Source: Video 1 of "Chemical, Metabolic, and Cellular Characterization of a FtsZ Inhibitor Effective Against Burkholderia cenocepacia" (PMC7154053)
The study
The authors characterize C109, a benzothiadiazole compound already known to target the bacterial cell division protein FtsZ. They make and test derivatives, study the compound's stability and resistance to it, and follow single bacteria exposed to it.

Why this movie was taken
It is the single-cell part of the study. Wild-type Burkholderia cenocepacia J2315 from exponential phase was sparsely seeded in a microfluidic device at 37°C and perfused with 7H9 medium. The protocol was drug-free growth (about 3 h), C109 at 100 µg/ml, 12.5 times the MIC (4 h), drug-free medium (12 h), then C109 again at the same dose (24 h). Single panel, phase contrast, 100X objective, no fluorescent marker; cells look dark on grey. One image every 20 min; the clock at top left (hours:minutes) runs from 00:00 to 41:00, so it may not match the nominal protocol times exactly. A "C109" label at top right indicates drug treatment. Scale bar 5 µm.

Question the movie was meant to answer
How do individual cells grow, divide and change in shape or integrity with and without C109, and do responses differ between cells or between exposures?

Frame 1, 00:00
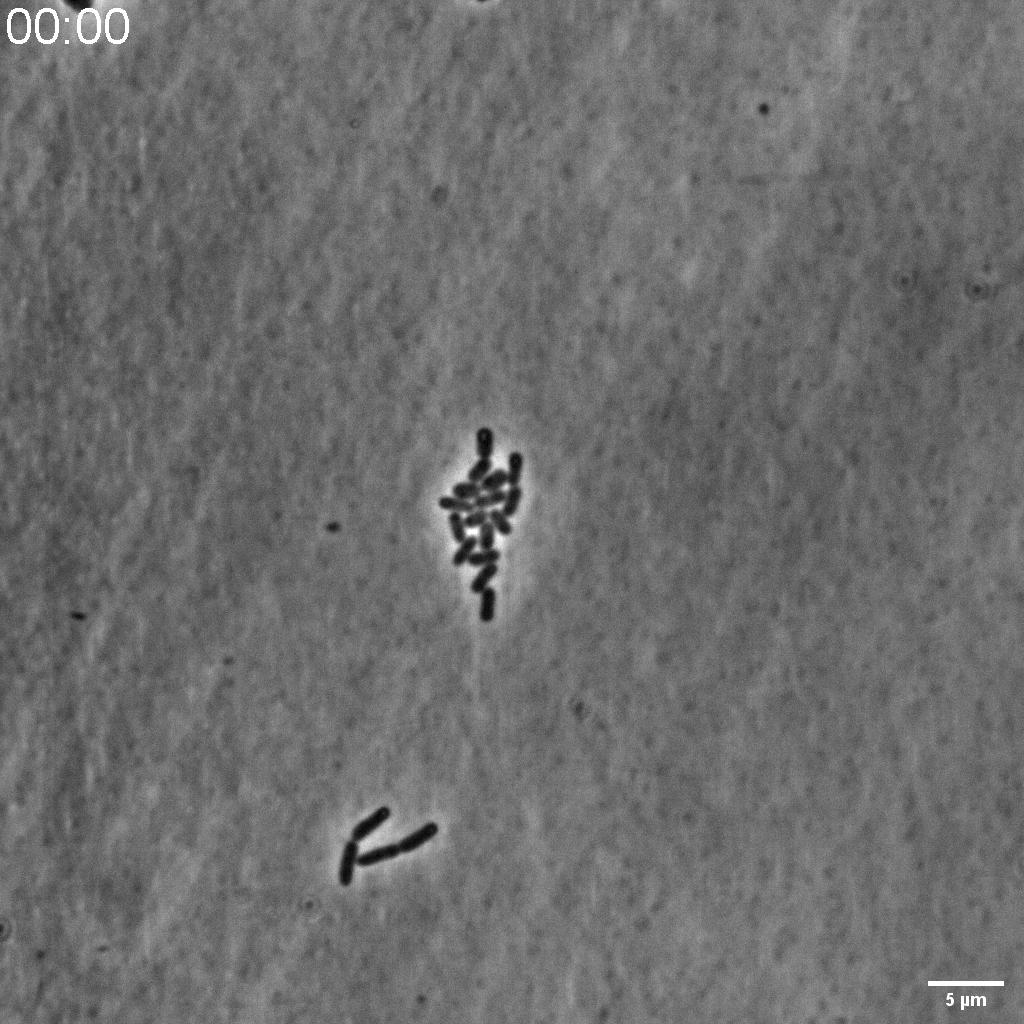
Burkholderia cenocepacia is a Gram-negative rod that grows by inserting new peptidoglycan into its wall and divides by binary fission. In rod-shaped bacteria generally, FtsZ, a tubulin-like GTPase, polymerises into a ring at midcell and recruits the enzymes that build the septum. C109 targets FtsZ, so the experiment asks what happens when division is hit while growth may continue. Cells could elongate into filaments, stop growing or lyse, and survivors may or may not resume division after washout. FtsZ itself is unlabelled, so its state must be inferred from cell length, constrictions and separation. Phase darkness reports dense cytoplasm, so a cell that turns pale has probably lost its contents.

No drug label is showing, and the cells look intact and competent to divide. About sixteen short rods, most roughly 2 µm long, pack into one microcolony, while four rods nearer 2.5–3 µm form a separate group. Daughters lying end to end or at angles suggest recent divisions without dispersal, so each group is probably a small clone, though cells could also have landed together. All are uniformly dark, with no filaments or ghosts. The length difference between groups is a pre-drug baseline; a single frame cannot give growth rate.

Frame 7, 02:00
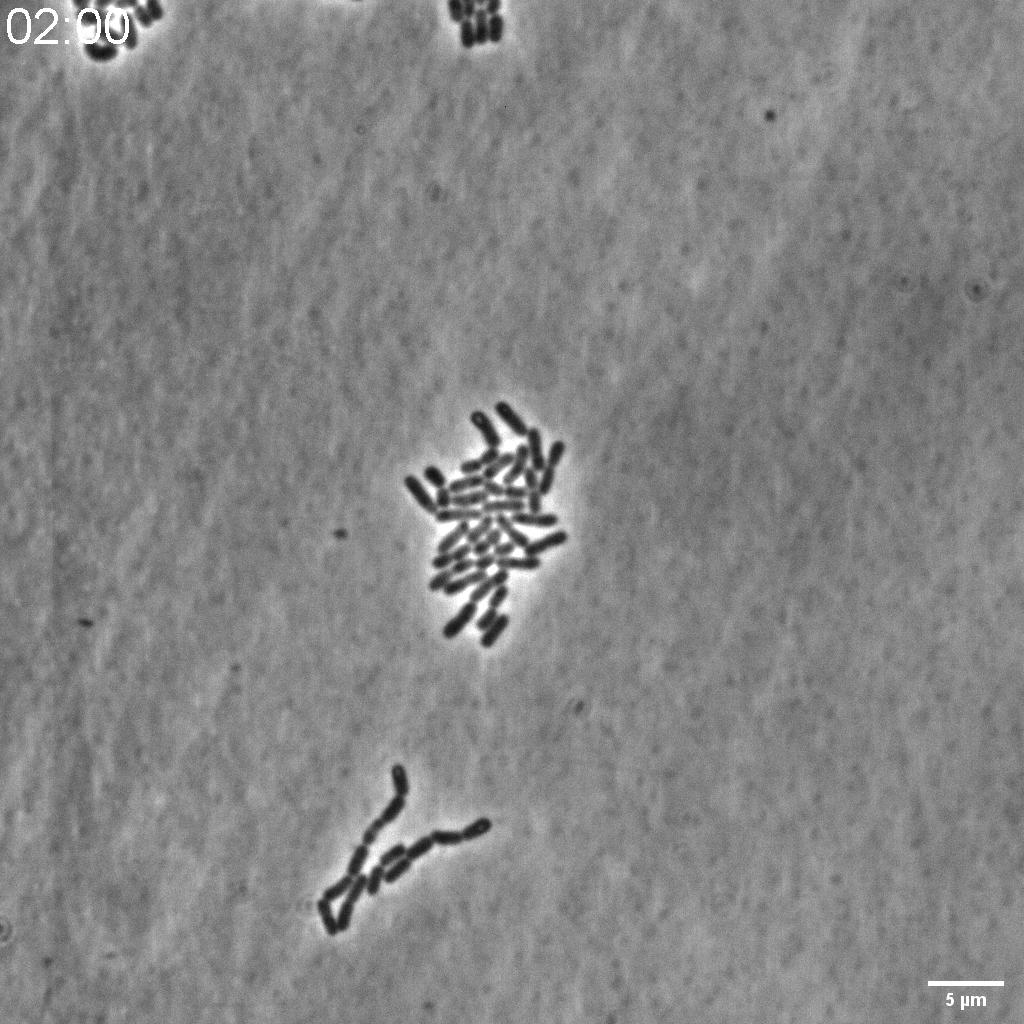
Both clones are growing and dividing without drug, with FtsZ-dependent septation at least keeping pace with wall elongation. The sparse clone's four longer rods constrict near midcell within the first 40 minutes, and a second round brings the clone to about 13 cells. The packed clone goes from about sixteen cells to around 40. These rough counts double about every 70–90 minutes, while the area of cell material doubles more slowly, about every 110–125 minutes. Division therefore runs slightly ahead of growth, and mean length falls from nearly 3 µm toward 2 µm in the sparse clone. The longer rods at the start were therefore probably just later in their cycle, rather than a different kind of cell.

Daughters stay end to end after septation, so the sparse clone first extends as chains. As cells keep elongating, the chains kink at the division sites and some sisters slide alongside each other, while the packed clone spreads outward. Neighbouring clones also grow into view at the field edge. No cell turns into a pale ghost, giving a healthy baseline for judging C109.

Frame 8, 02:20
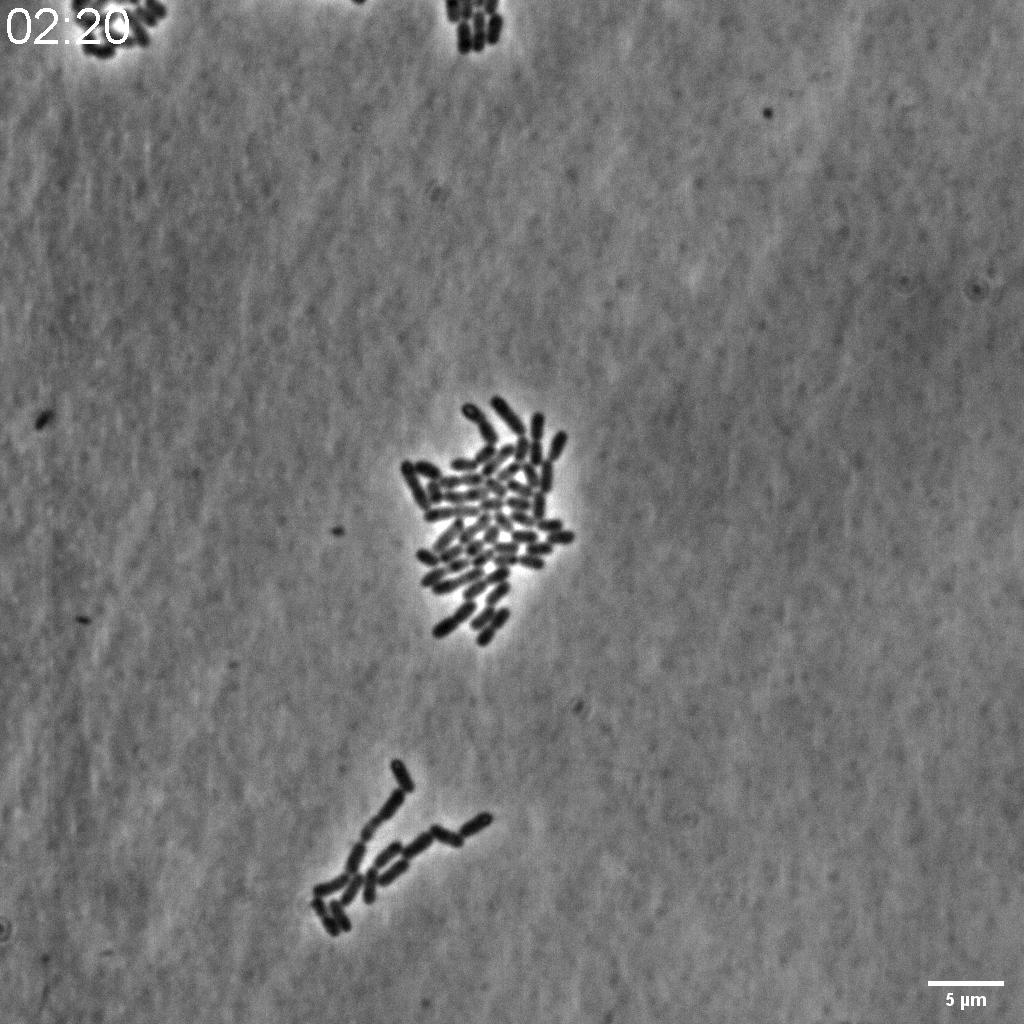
The cells are still dividing without drug, and this interval catches several septa finishing. On the packed clone's outer flank, rods that were 2.5–3 µm long with at most a shallow waist have become pairs of roughly 1.5 µm daughters, as have others at its upper and lower edges. The clone gains perhaps ten cells, in line with the earlier doubling estimate. Neighbours still elongate or only begin to pinch, so division is not synchronous. C109 would therefore meet cells at every stage of septation.

In the sparse clone, one rod at the bend has split and its daughter now lies beside its neighbour. Both arms fold more sharply at their division sites, probably because sisters keep elongating while joined only at their new poles. The paler cells in the packed centre keep their outlines and their place among dividing neighbours, so their tone is more likely a phase-contrast effect of crowding than lost cytoplasm.

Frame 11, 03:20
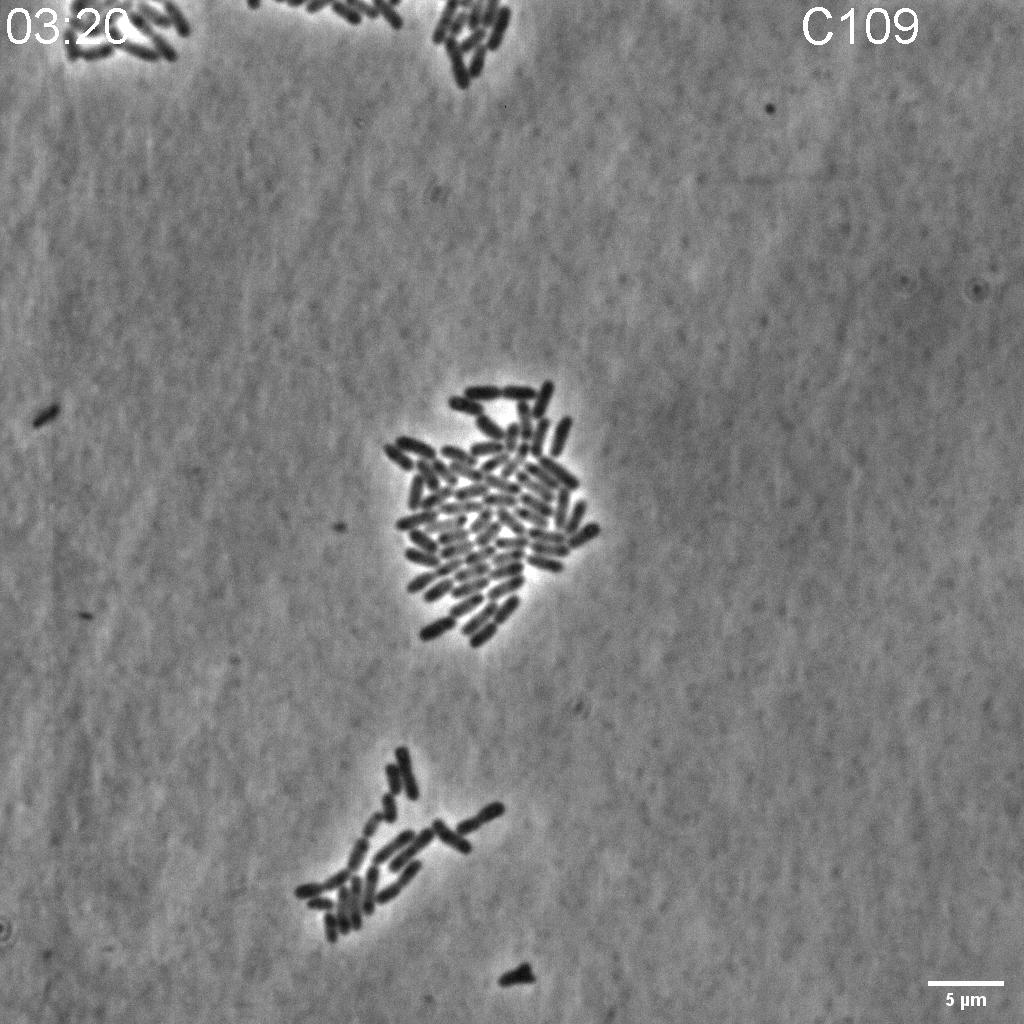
The clones grow and divide up to the drug switch, and the C109 label has only just appeared, so these cells have had at most about 20 minutes of labelled exposure. Several septa finish before then. In the packed clone, long rods on the left flank and lower edge separate into daughters, and one at the top becomes an end-to-end pair. In the sparse clone, the rod next to the upper tip splits, while the tip cell lengthens from about 2.3 to 3.4 µm without separating. The end cell of the other arm is long and waisted but still joined.

Long undivided rods also occurred without drug, so they are not yet evidence of FtsZ inhibition. Whether these septa finish or stall will be more telling. Most of the packed clone's slight paling spares outlines and is probably optical. One interior rod is different: between 02:40 and 03:20 it fades far more than the rods touching it, leaving a dense spot at one pole. It probably lost most of its contents, and since the fading starts before the label, a little background death may occur without drug. A small dark cluster appears abruptly beyond the sparse clone, probably cells or material carried in by flow during the medium change rather than offspring.

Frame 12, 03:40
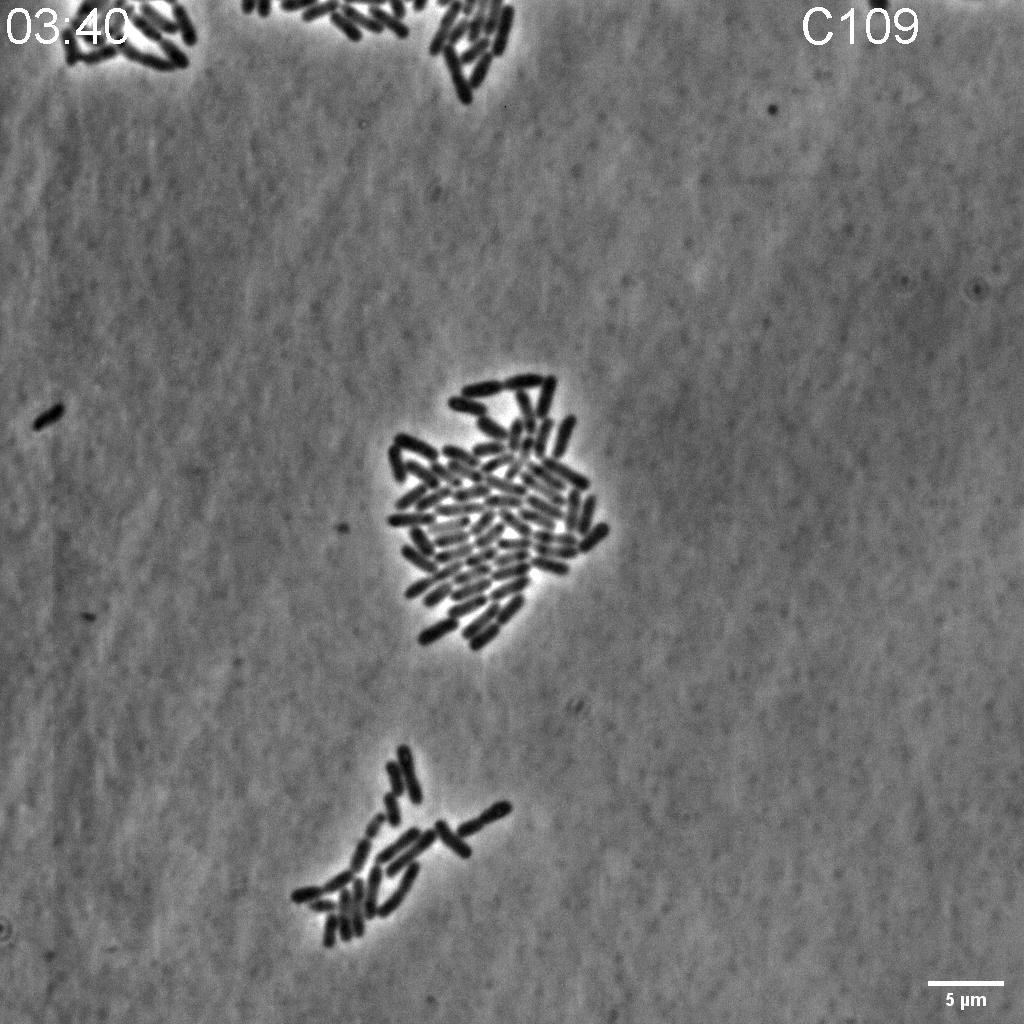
The cells are still elongating, but few, if any, clearly finish dividing. That is the pattern expected when C109 hits FtsZ while wall synthesis continues, though 20 minutes is too short to be sure. The packed clone shows no clear gain in cells, against about ten in a comparable drug-free interval. In the sparse clone, the long upper tip cell remains undivided and the waisted end cell lengthens from roughly 3.4 to 3.9 µm with its halves still joined. An isolated rod, which settled apart from both clones by 02:20, also lengthens, from about 2.3 to 2.6 µm.

This growth bends the chains: the arch atop the packed clone bows outward, and a left-flank pair folds into a hairpin, probably because sisters push against their shared pole. The clone's outline expands by only a few percent, so growth may also be slowing. No further cell becomes a ghost, so C109 has not yet caused visible lysis. The dark cluster has vanished, supporting flow-borne cells or material rather than offspring.

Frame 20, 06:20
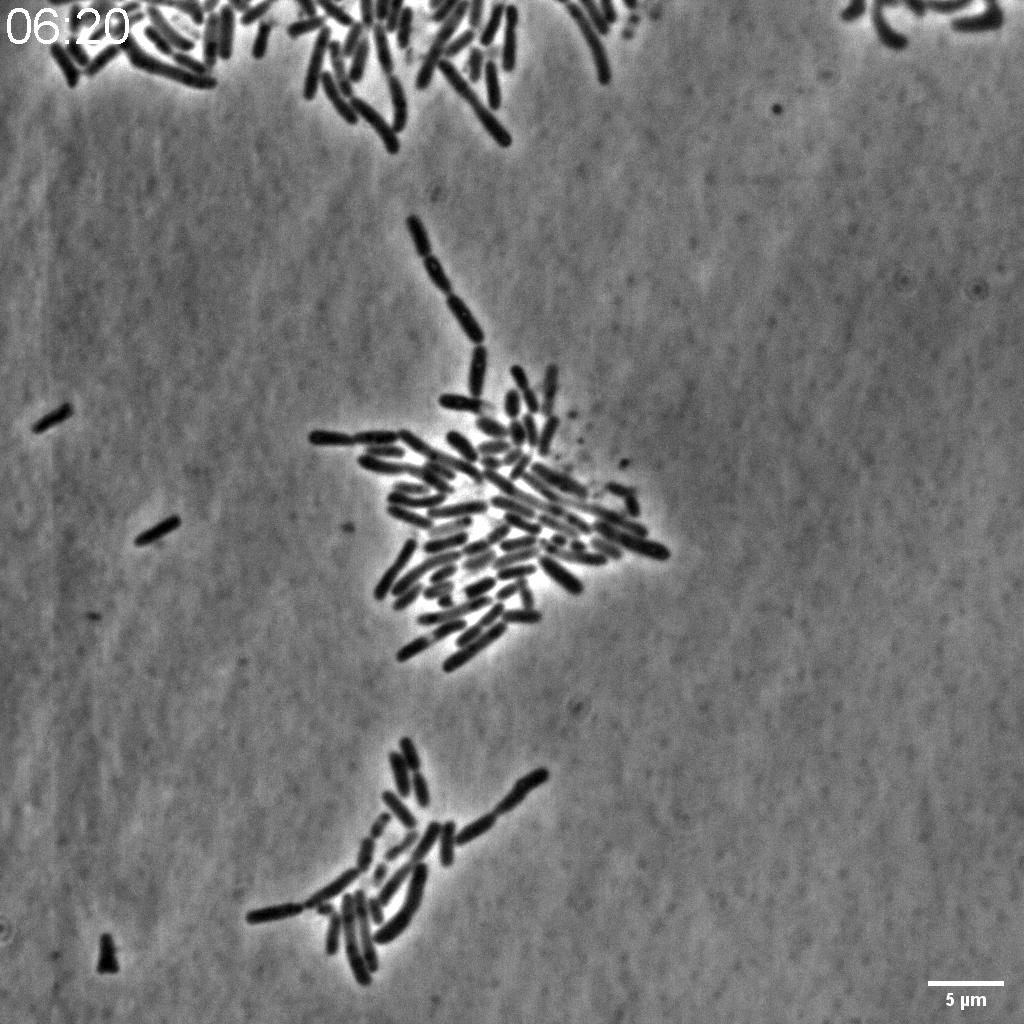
Under C109 the cells keep growing, but ever more slowly, and some lyse while the drug is still flowing. The isolated rod shows this best: it lengthens from about 2.6 µm at 03:40 to 3.5 µm by 05:20, then stops. In the packed clone, the pair from the arch breaks free at one end and becomes a chain of about four rods of 2.5–3.5 µm, and the sparse clone's tip cell separates by 04:00. Septation is therefore delayed rather than fully blocked, which weakens my earlier suggestion that it was stalling. The waisted end cell, however, lengthens without visibly separating, and a curved rod beside it reaches about 5.5 µm and thickens.

Lysis begins early. A short left-flank rod is a faint remnant by 04:00, an interior rod of the sparse clone pales by 04:40, and granules lie beside the packed clone's outer flank by 05:40. Also at 05:40, a thickened interior rod has become a dense sphere, and by 06:00 it is gone. Loss of rod shape before disappearance points to failing peptidoglycan, with faulty septal wall or another effect of this dose as possible causes.

The label has just disappeared. Between 06:00 and 06:20 the isolated rod shortens by about 15%, and a second rod that arrived at 04:00 shortens from about 4.1 to 3.3 µm. The free chain does not, so these two cells may have lost turgor at the medium change.

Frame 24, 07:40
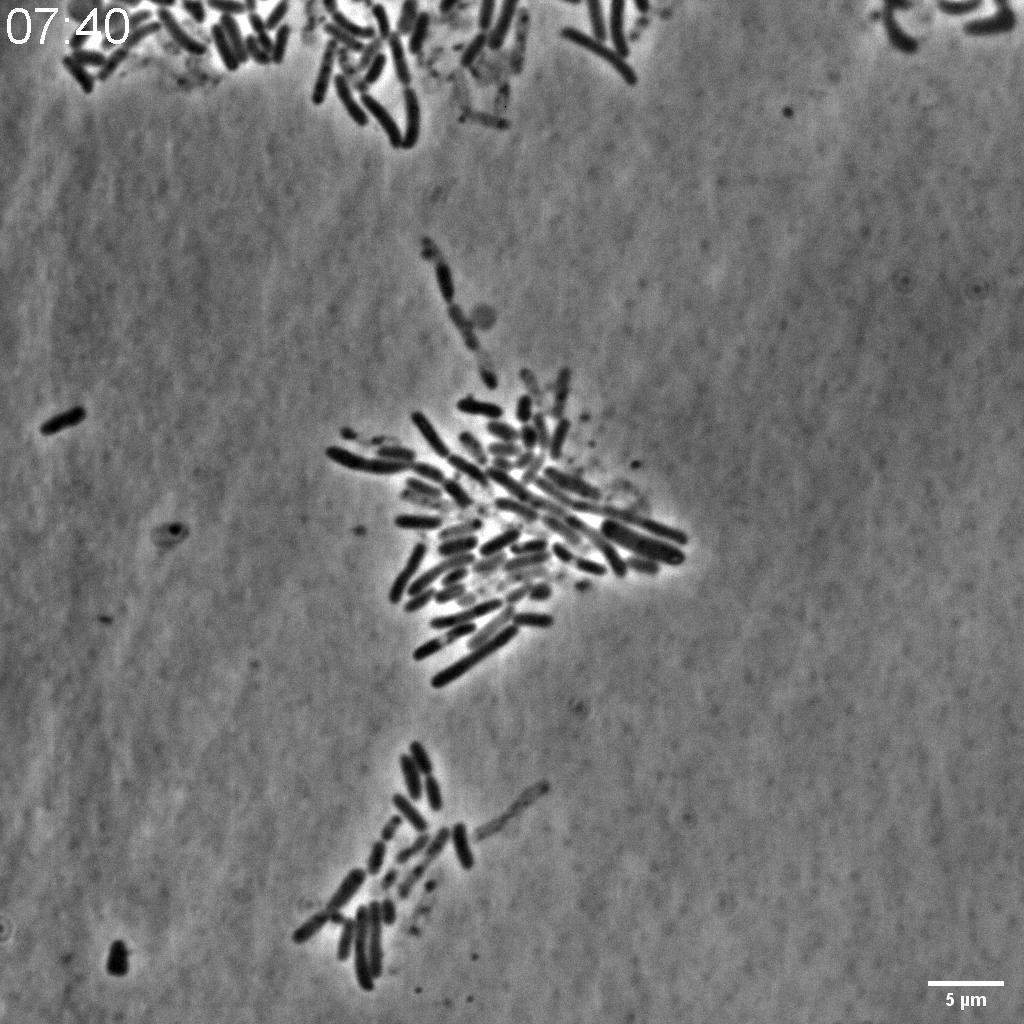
Cells keep lysing after the label has gone, and faster than before, so removing C109 does not rescue those already damaged. Two rods at the end of a left-flank chain are fragments by 06:40. The sparse clone's waisted upper arm and thick curved rod stay dense until 07:20, when the arm's neck turns pale. By 07:40 the arm is a pale shell and the rod only fragments. Such abrupt emptying, with the outline partly preserved, fits envelope rupture. The arm's two halves empty in the same interval, so its septum had probably never sealed them apart, and the pale neck suggests that this site was the weak point.

The packed clone's free chain empties from its base outward, one rod by 07:20 and most of the rest by 07:40, leaving one dense cell and a pale round body, perhaps a wall-deficient remnant or bleb. Pale gaps are not all fatal: a lower rod interrupted by a gap at 06:20 is continuous again at 06:40, so its cytoplasm had probably shrunk back and refilled an intact envelope.

Length alone does not decide fate: one isolated 3 µm rod collapses by 07:20, while the other survives. At the outer tip, a 5 µm rod thickens but stays intact. Survivors show no clear return to regular division. Probably, growth exposes wall defects made during treatment, but retained drug or osmotic stress from the medium change could contribute.

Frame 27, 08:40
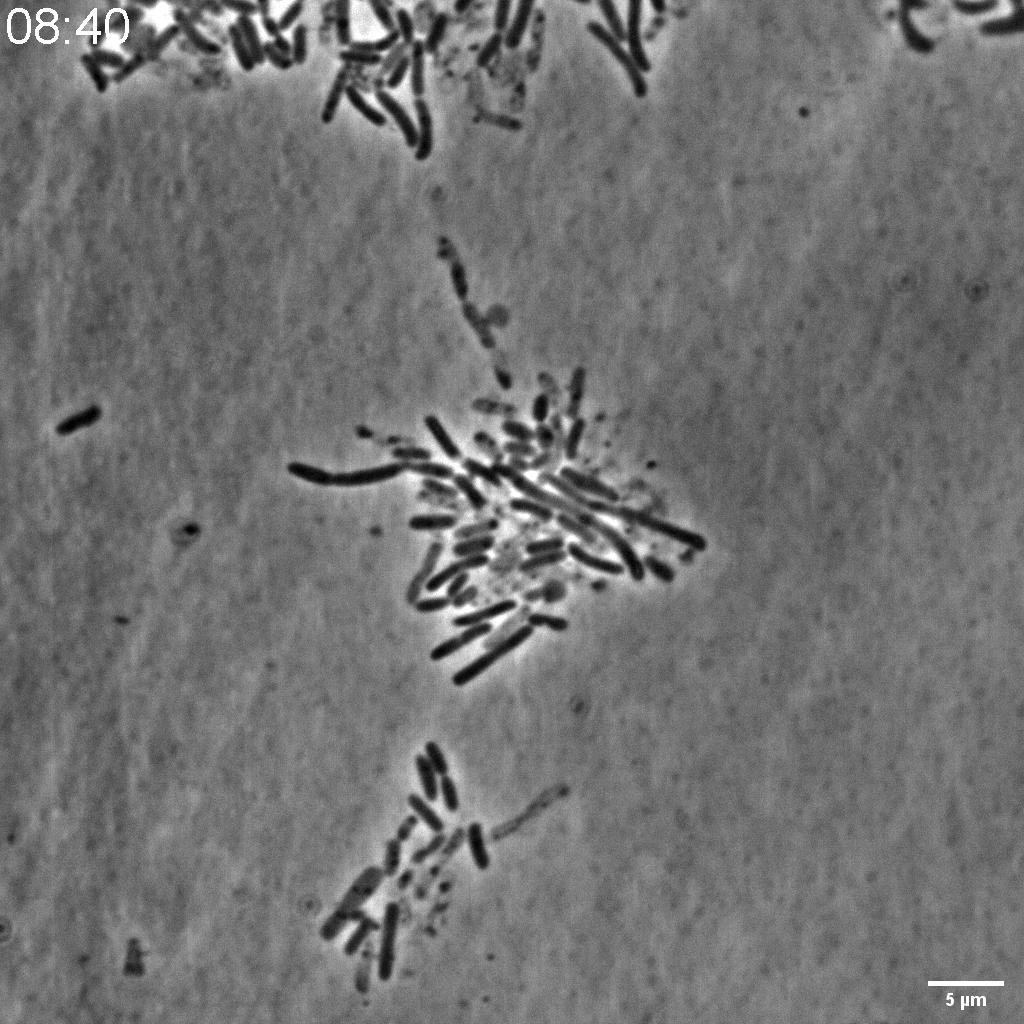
Survivors are now diverging, with a few growing again, many apparently arrested and others still lysing. The curved rod on the packed clone's left flank extends steadily outward, from about 5.5 to 7.5 µm in an hour, faster than the slow growth seen under C109. A constriction becomes clear about a third of the way from its outer end. It has not visibly separated, so this may be FtsZ-driven septation restarting or an older septum still being completed. The isolated rod stays dark and near 3 µm, so intact does not necessarily mean recovering.

Most new losses come by 08:00. A dense central rod gives way to a pale rounded body, one of the sparse clone's parallel rods empties, and the thick outer-tip rod vanishes, leaving at most debris, so it lysed or detached. One left-flank rod pales only by 08:20. This slowing suggests the most damaged cells fail first, though residual drug could still contribute.

